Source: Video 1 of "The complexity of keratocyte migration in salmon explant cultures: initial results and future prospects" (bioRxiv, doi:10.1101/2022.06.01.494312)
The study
The authors pull scales from freshly killed farmed Atlantic salmon, stick them to glass-bottom dishes and film the skin epithelial cells (mainly keratocytes) in these explant cultures, both as sheets and as single cells. The medium is a salt solution (HBSS) with antibiotics and no nutrients. Dishes are kept at 4 °C and imaged at room temperature.

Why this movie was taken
It is the large-field overview of one scale and the sheet of cells next to it. It is label-free differential interference contrast (DIC), so grey levels show optical relief, not a marker. No treatment is compared. Each frame appears to be stitched from adjacent 10X fields. This type of recording was taken every 2 min; the 37 frames here run from 0 to 720 min on the printed clock, so about 20 min apart. Scale bar 500 µm (printed sideways). It is probably the 3-day-old culture of the paper's Figure 1, but this is not stated.

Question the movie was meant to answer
How do the cell sheet and its edges behave over several hours at room temperature?

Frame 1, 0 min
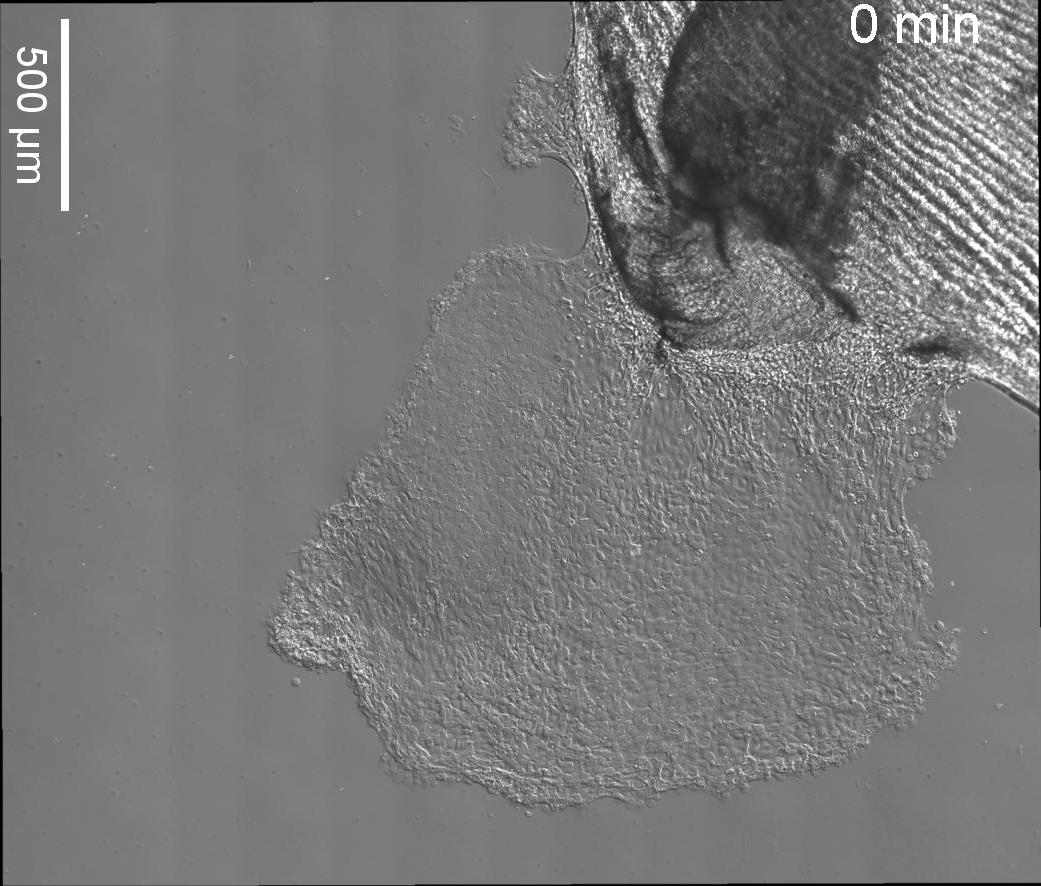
The epidermis of a plucked salmon scale is healing onto glass: its keratocytes have crawled off the scale as a continuous sheet, still joined to the tissue they came from. In fish skin this behaviour rapidly covers wounds. Each keratocyte pushes out a broad, actin-driven lamellipodium and pulls with myosin, while cell junctions spread that pull through the sheet, so a free edge advances only if crawling and adhesion outweigh contraction. The medium supplies salts and glucose at most, so the cells probably run largely on reserves, and the move from 4 °C to room temperature should speed up their motors and actin turnover. The movie asks which way that balance tips over 12 hours.

At the start the sheet is already large, reaching about 1.2 mm from the scale corner, with the ridged, mineralised scale behind it. Cells are crowded at the scale margin and drawn out into strands radiating from the corner, which suggests tension between sheet and scale. The smooth concave bay beside the small separate outgrowth also looks like an edge under tension. Most of the interior is thin and well spread, but the outer rim and especially the far tip are rough and thick, probably from crowded or rounded cells. One frame cannot show whether these edges are advancing or retracting.

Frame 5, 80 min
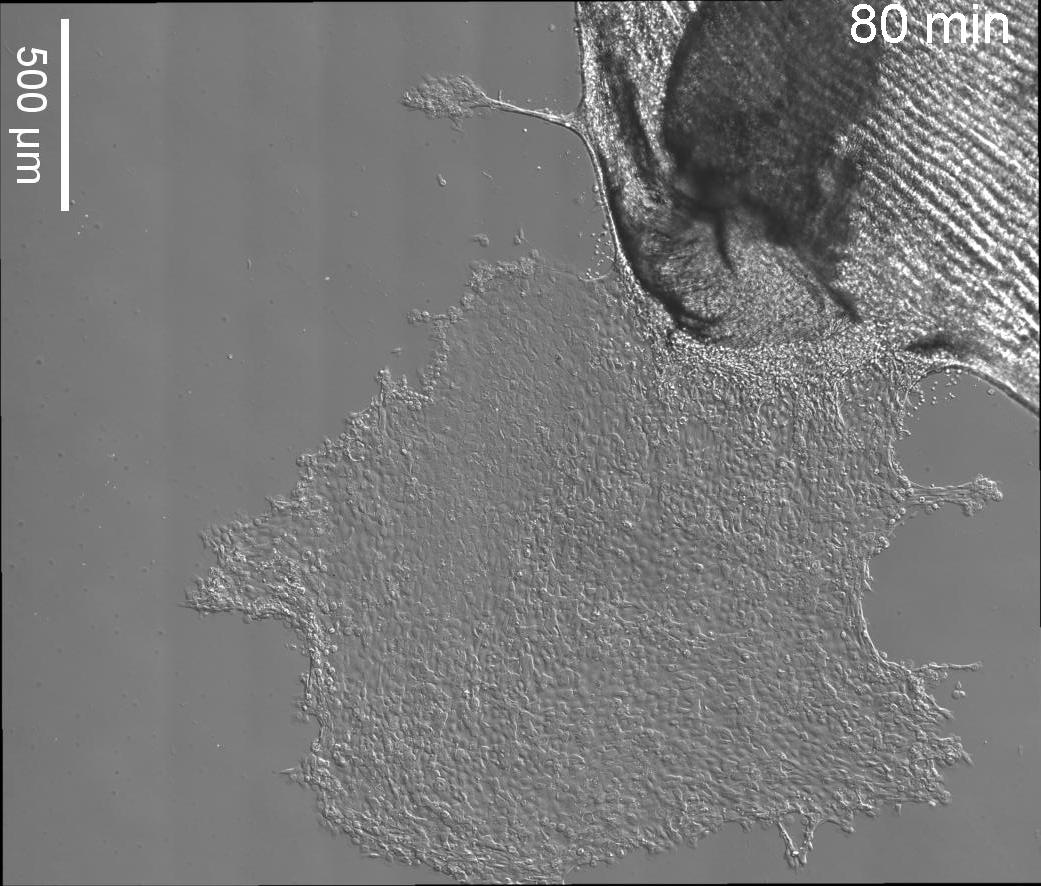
The outer sheet is crawling away from the scale, while cells at its flanks lose ground or break away. The far tip and the front opposite the scale have each advanced about 200 µm in 80 min, or 2-3 µm/min, so crawling outweighs contraction there. The tissue feeding that front, on the flank side of the scale corner, streams outward at about 4 µm/min from close to the scale onward and is slower near the rough rim. The scale is therefore not holding the sheet back there: cells leave it freely and probably crowd against a slow edge. The thin tissue on the other side of the corner, near the small outgrowth, hardly moves.

Drag does show in the small outgrowth, whose cells travelled about 250 µm as a cluster and drew the tissue behind them into a thin tether, so junctions hold under strong pull. On the flank opposite the tip, bays appeared first next to the scale, then farther out, leaving fingers at points that kept moving outward or stayed adherent. Their smooth arcs suggest actomyosin cables under tension. Round cells stranded on the bared glass suggest that some junctions failed. The strands radiating from the scale corner faded, perhaps because cells there rearranged and relieved local tension.

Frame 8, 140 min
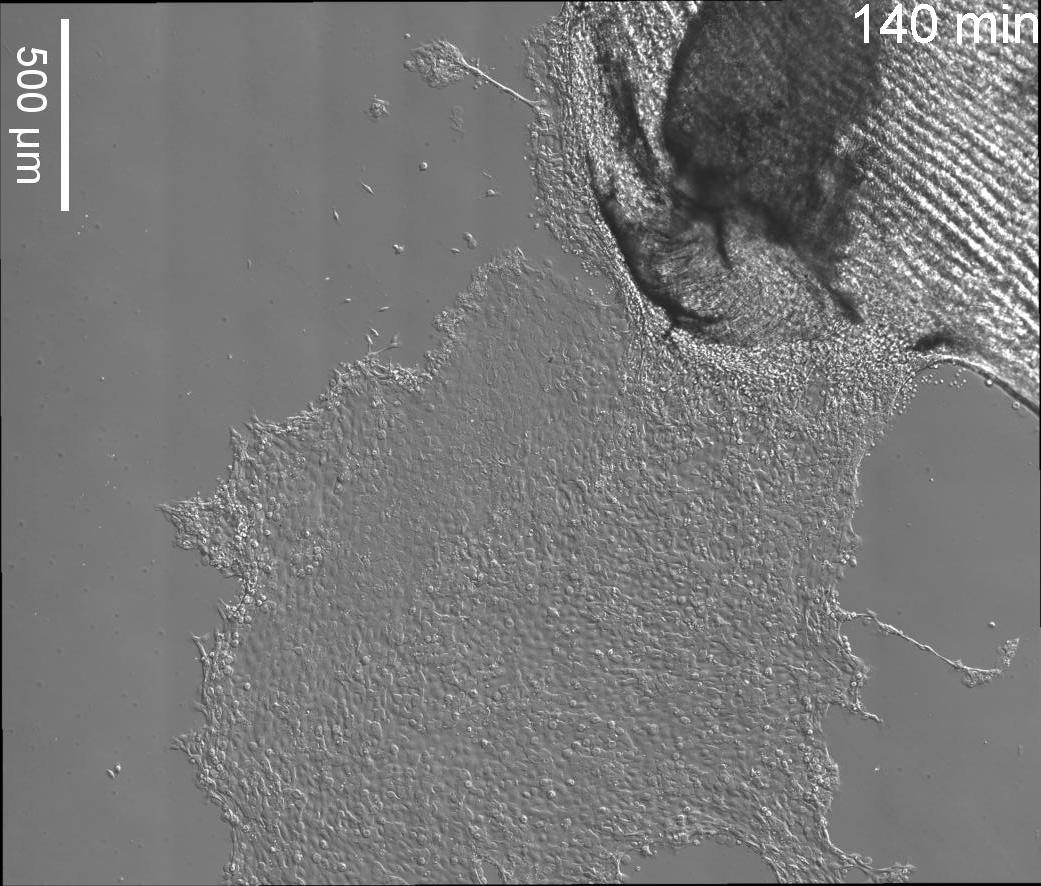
The sheet is now turning as it flows, while the scale releases a second wave of cells. Its interior streams away from the scale at about 5 µm/min and curves toward the older front, while the tissue behind the tip drifts toward the small outgrowth at about 3 µm/min. The thin tissue beside the scale corner stays slow, so the sheet swirls around its quiet outgrowth side. The edges follow: the tip slides along the margin toward the outgrowth, the side beside it advances about 250 µm (4-5 µm/min) and swallows the notch, and the opposite flank's finger moves over 400 µm away from the scale. Crawling cells probably steer each other through their junctions. The flank bays I blamed on contraction may thus partly reflect tissue moving away, and one has straightened.

Along the bare scale margin, the taut concave border held until 100 min, broke into lobes by 120, then spread to about 170 µm, mostly in the last 20 min. Stored or newly mobilised epidermal cells probably feed it; division would be too slow. This front also carries the outgrowth's tether base outward, and the tether shortens as its cluster swings back. More single cells, some spindle-shaped, now lie on the glass, suggesting that junctions continue to fail locally.

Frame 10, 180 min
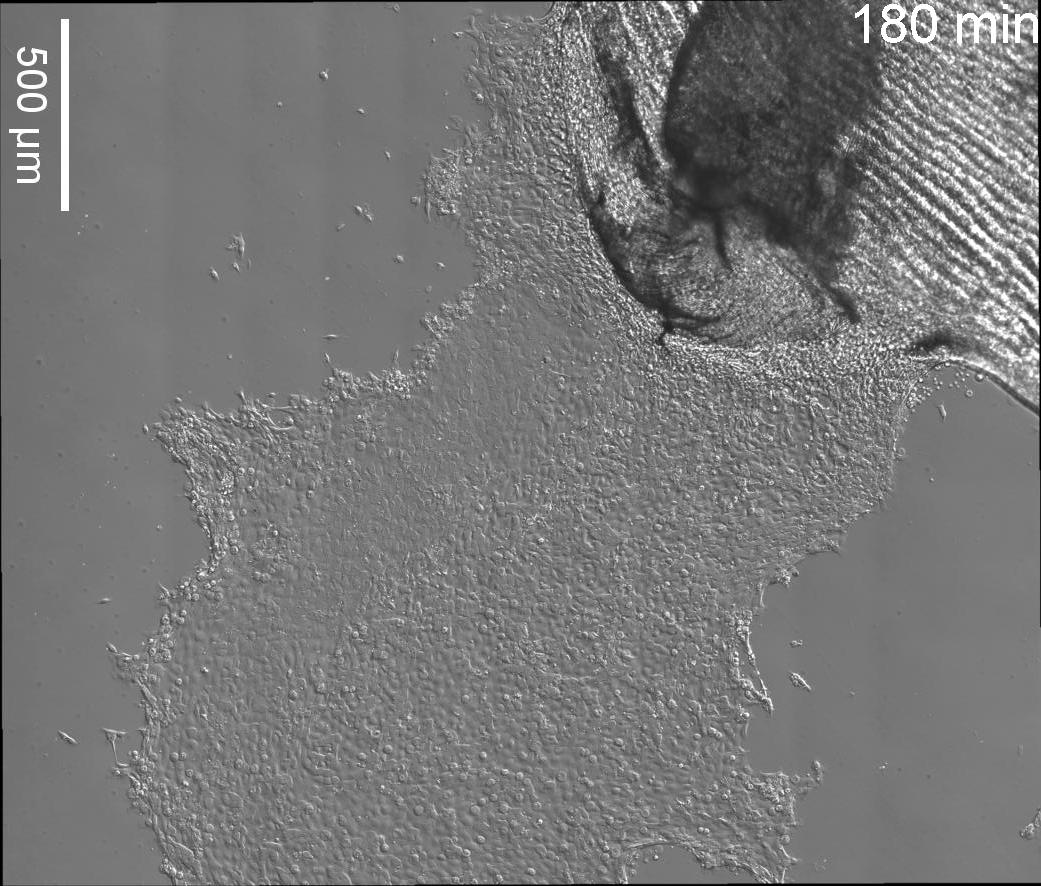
The sheet is closing its own gap beside the scale while the outer tissue streams on toward the older front. The second wave advances about 150 µm (roughly 4 µm/min) and by 160 min has met the main sheet, filling the bay between them. Cells there probably lost their free edges and formed new junctions, as merging wound edges do; a texture boundary still separates thin, spread cells from denser newcomers. The outgrowth's cluster travels about 300 µm toward the main sheet, its tether shortens, and the wave takes it in by 180 min.

The tip slides another 200 µm or so. Farther out, the front gains 150-200 µm while the opposite flank withdraws about 250-300 µm, yet that flank advances about 100 µm near the scale. Between them the interior flows at 5-6 µm/min, roughly twice as fast as the tissue behind the tip or the thin tissue beside the corner. Such unequal motion is a sheared stream rather than a turning disc, and the advance near the scale shows that outflow feeds it. The long flank thread has lost its end cluster by 160 min, so its cell links failed; the remaining strand shortens and folds toward the sheet, suggesting contraction or recoil.

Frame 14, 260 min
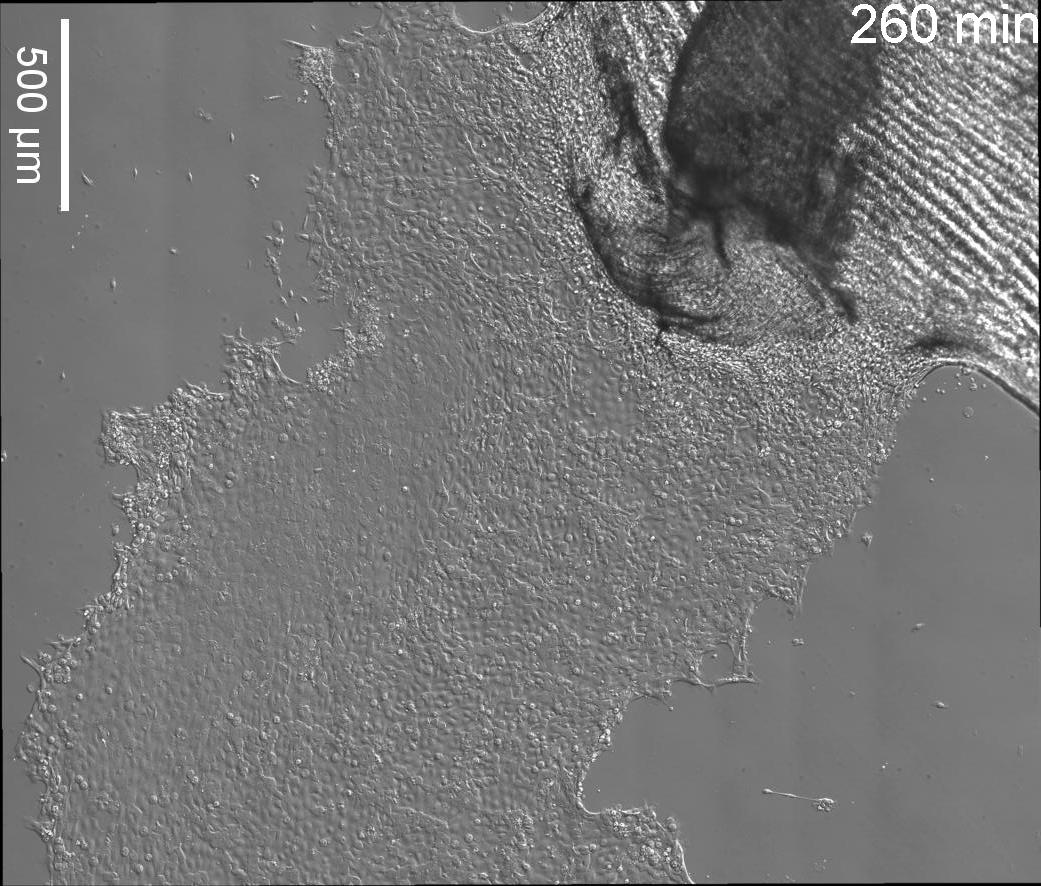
The scale is now feeding a broad stream that runs obliquely across the whole sheet toward the older front. Its core moves at about 6 µm/min, while the tissue behind the older front lags at 2-3 µm/min, so the sheet shears rather than wheeling about the scale corner. The second wave, a separate stream, advances about 350-400 µm (4-5 µm/min), and the clump at its leading point travels still farther. Beyond it the outer front gains 200-270 µm. The opposite flank is the rear of the stream: it withdraws 400 µm or more far from the scale, yet holds or edges outward close in, where fresh tissue replaces what leaves. The tissue in view grows by about 0.5 mm², and the flow also diverges, so outflow and cell flattening both seem to contribute.

A smooth patch of probably very flat cells appears beside the scale corner by 220 min, then moves outward at roughly 4 µm/min with the stream. Curved streaks of elongated cells nearby probably align with stretch or shear. Smooth arcs on the flank suggest tension where cells remain anchored. On the bared glass a small cluster is joined to another cell by a thread of about 140 µm. Salmon keratocytes form such actin-based membrane tubes between cells (PMC13247071), though this one could be a drawn-out junction.

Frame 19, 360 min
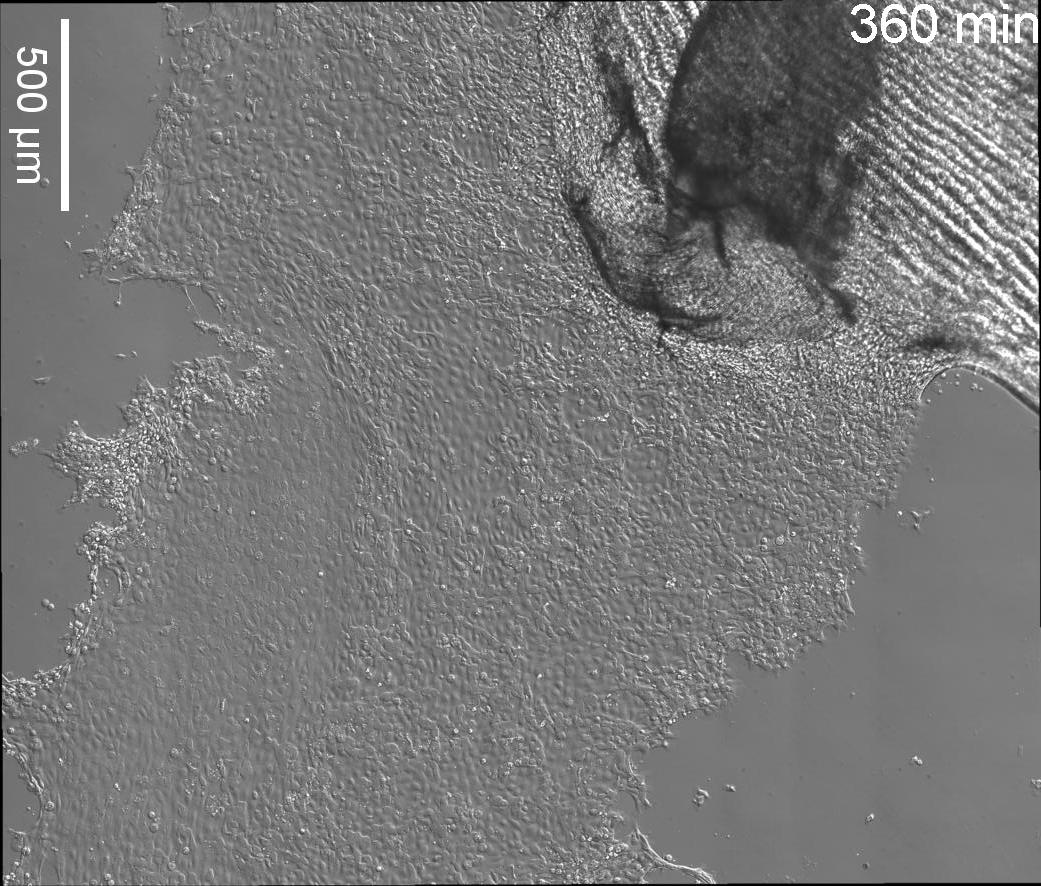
The sheet is now gaining ground on both sides because its stream from the scale is fanning out. The second wave advances about 500 µm (5 µm/min), and its leading clump goes roughly 700 µm, first outward, then swinging toward the older sheet so that the notch between them narrows. A last gap beside the scale has closed by 280 min, and interior tissue, including bands of elongated cells, moves outward at 4-5 µm/min, as if the tissue behind keeps feeding the front.

The flank that had been withdrawing reverses, advancing about 150-270 µm and filling its deep bay, as strands bridge small holes that later close. The flow spreads apart as it moves, so fresh outflow is being supplemented by flattening or rearranging cells. Meanwhile the older front gains under 100 µm in places and forms new bays, and the thin tissue behind it has slowed to below 2 µm/min. Its crowded rim probably crawls poorly or is under tension. Other work on fish keratocyte sheets found cells riding on their neighbours without touching the glass (PMC8918985), which could explain such rounded crowding, but this movie cannot show their adhesion. The cluster with the thread leaves the field around 280 min, so the fate of that link is unknown.

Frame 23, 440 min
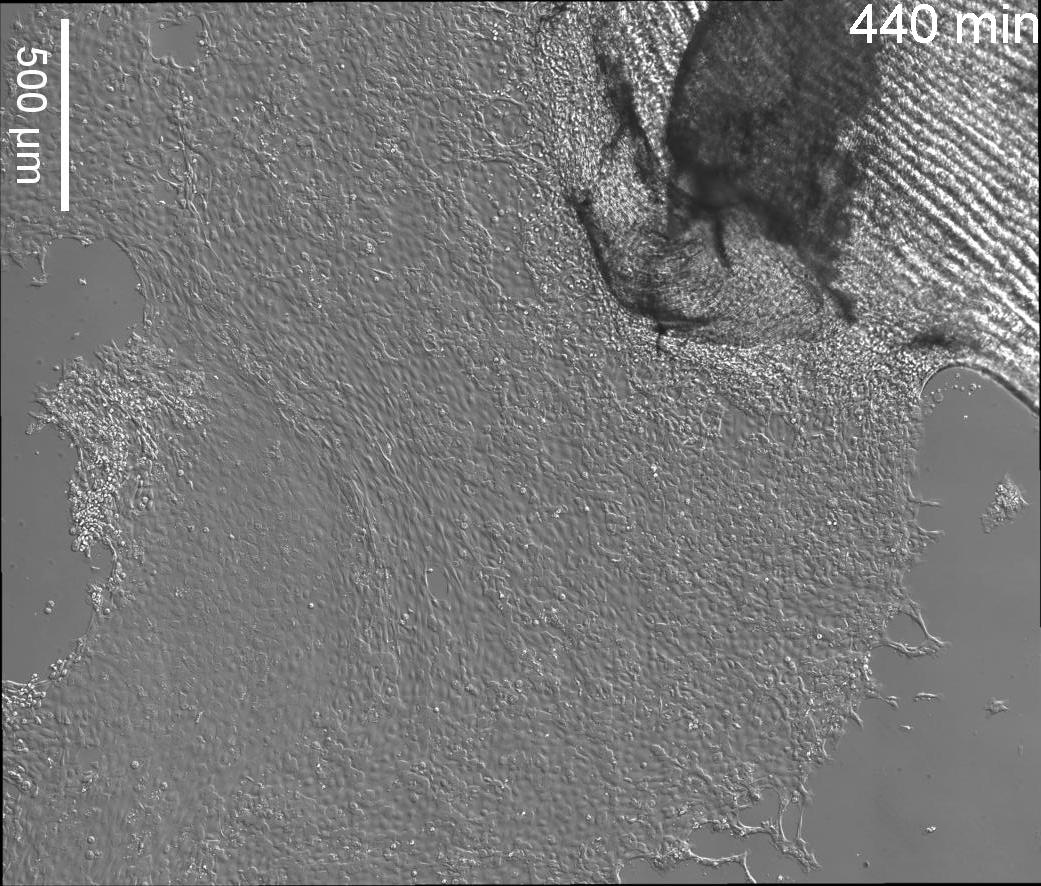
The sheet now flows around an obstacle: the older front and the thin tissue behind it are almost still, and tissue from the scale splits into two streams that pass on either side. The second wave runs outward at about 5 µm/min, advances about 400 µm and leaves the field around 420 min. The other stream runs directly away from the scale at 4-5 µm/min, so the flank far from the scale gains about 400 µm but only tens of micrometres next to it. Between the streams the slow patch moves less than 1 µm/min. Its crowded edge draws into a compact mass of rounded cells, supporting poor crawling there. Elongated cells align in a band along the patch's border, exactly where moving tissue shears past still tissue.

The notch beside the rim fills as cell strands bridge small gaps that then close. Its remaining margin becomes a smooth arc, suggesting an actomyosin cable.

Diverging flow also strains the sheet: a hole opens behind the second wave's front by 400 min, reaches about 150 µm by 420 and drifts outward with the tissue, and a slit starts beside the band by 440. The flank frays into fingers and loops, probably where junctions yield. A free cell cluster enters beyond the flank and wanders, so cells can migrate without the sheet.

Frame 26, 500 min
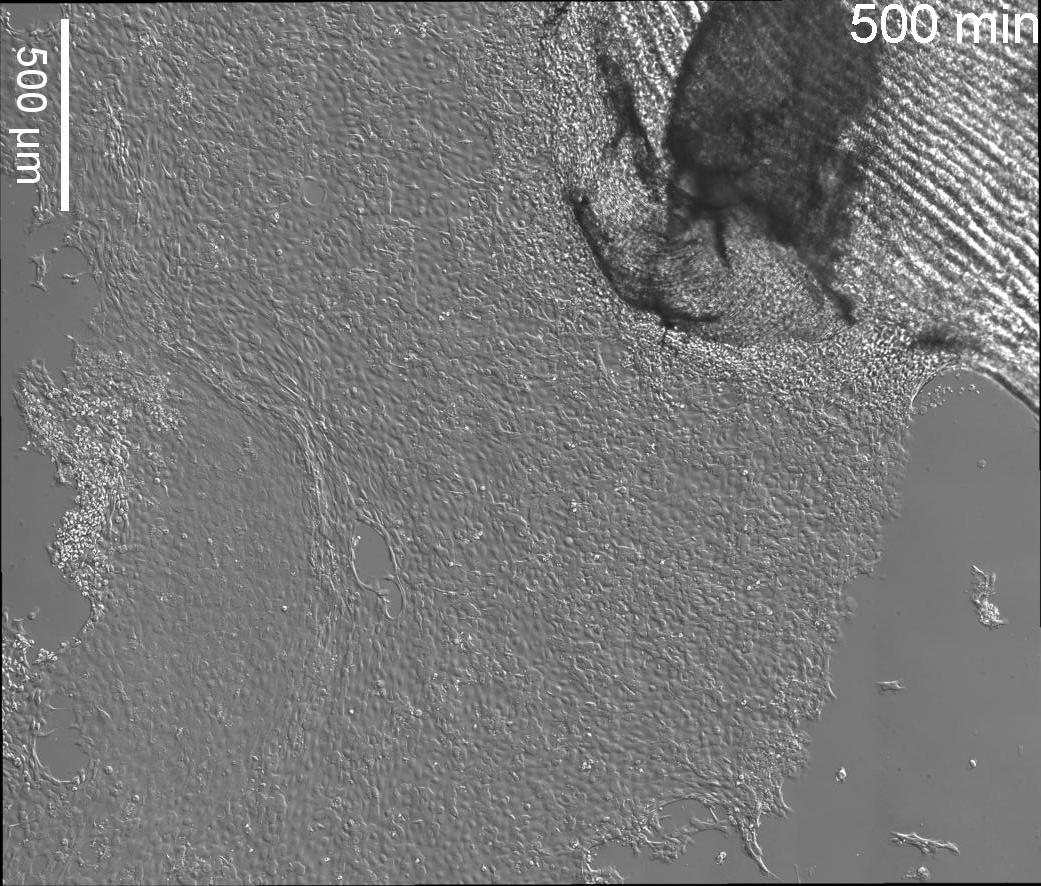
The main stream swerves: within about 40 min the tissue between band and flank turns from flowing straight away from the scale to flowing toward the older front, at an undiminished 4-5 µm/min. The flank is now its rear, so its widening reverses. Far from the scale it withdraws about 100 µm or more, but it scarcely moves beside the scale, where tissue still comes out. The cause is not visible; perhaps the finger loops that had anchored the flank gave way, for they break and leave strands on the glass.

The notch margin advances roughly 100 µm, and the crowded rim and thin tissue behind it now creep outward about 60 µm, still with a compact mass of rounded cells. The band of elongated cells shifts faster, about 100 µm, and tightens into dense strands, probably by compression against the slow patch plus shear along it.

A slit beside the band widens into a hole of about 130 by 200 µm by 480 min, carried along with the tissue. By 500 it is already narrower and a cell strand cuts off one end. Two smaller openings nearby appear by 460 and close by 500. Tension probably opened them, but compression, crawling or edge contraction is starting to win.

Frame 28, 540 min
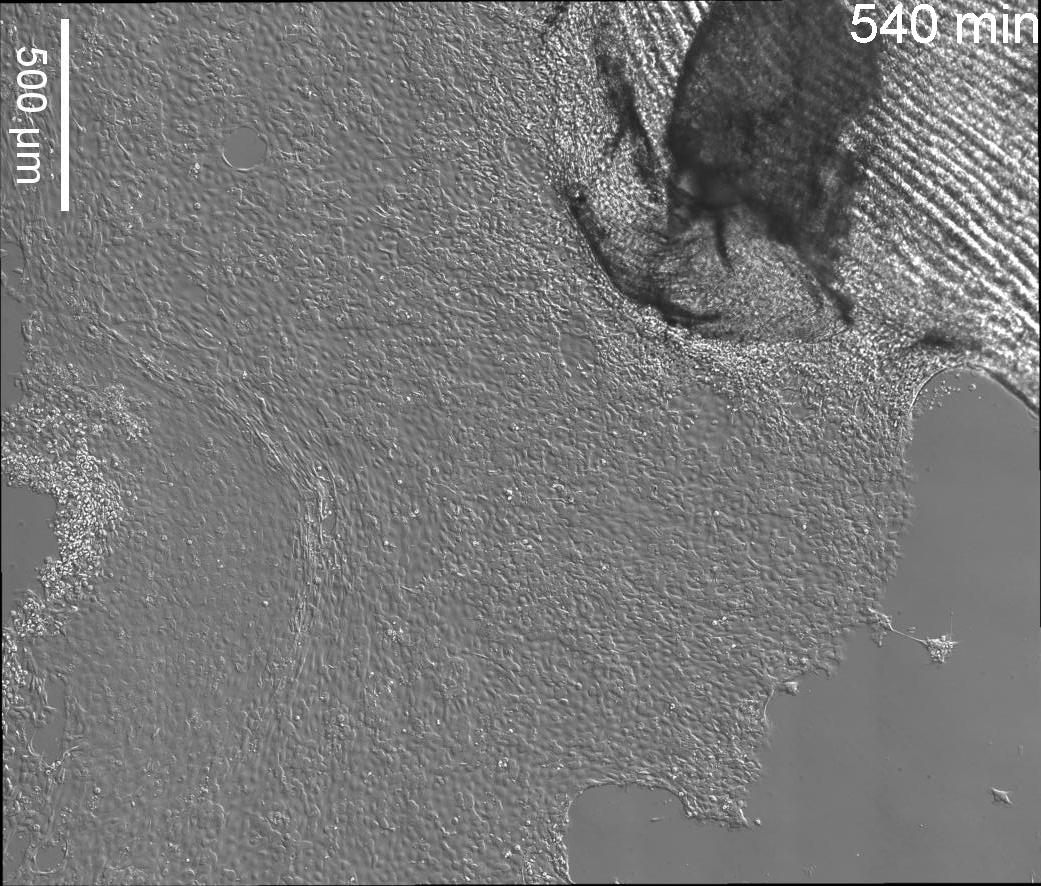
The sheet is still flowing toward the older front, and its holes are proving short-lived. The large tear beside the band of elongated cells narrows to about 80 µm by 520 min and is all but sealed by 540, leaving thick aligned strands. Its sides met along the band, so compression against the slow patch probably helped crawling or edge contraction. Meanwhile a small opening or very thin patch in the second wave travels about 200 µm outward (5 µm/min) and widens to a clear hole of about 115 µm, so strain has shifted to where the flow spreads apart.

The notch margin advances nearly 200 µm. The thin tissue behind the crowded rim shifts only about 40 µm, or 1 µm/min, against 4-5 µm/min in the stream beyond the band. The rim is thus not being carried along: it and the patch behind it still act as a brake.

The flank gains about 60 µm midway but loses about 100 µm or more farther out. A strand-bounded hole there breaks open into a smooth-edged bay, as expected when junctions fail and a taut margin recoils. The wandering cluster nears the flank and becomes joined to it by a thread, so free cells can regain contact.

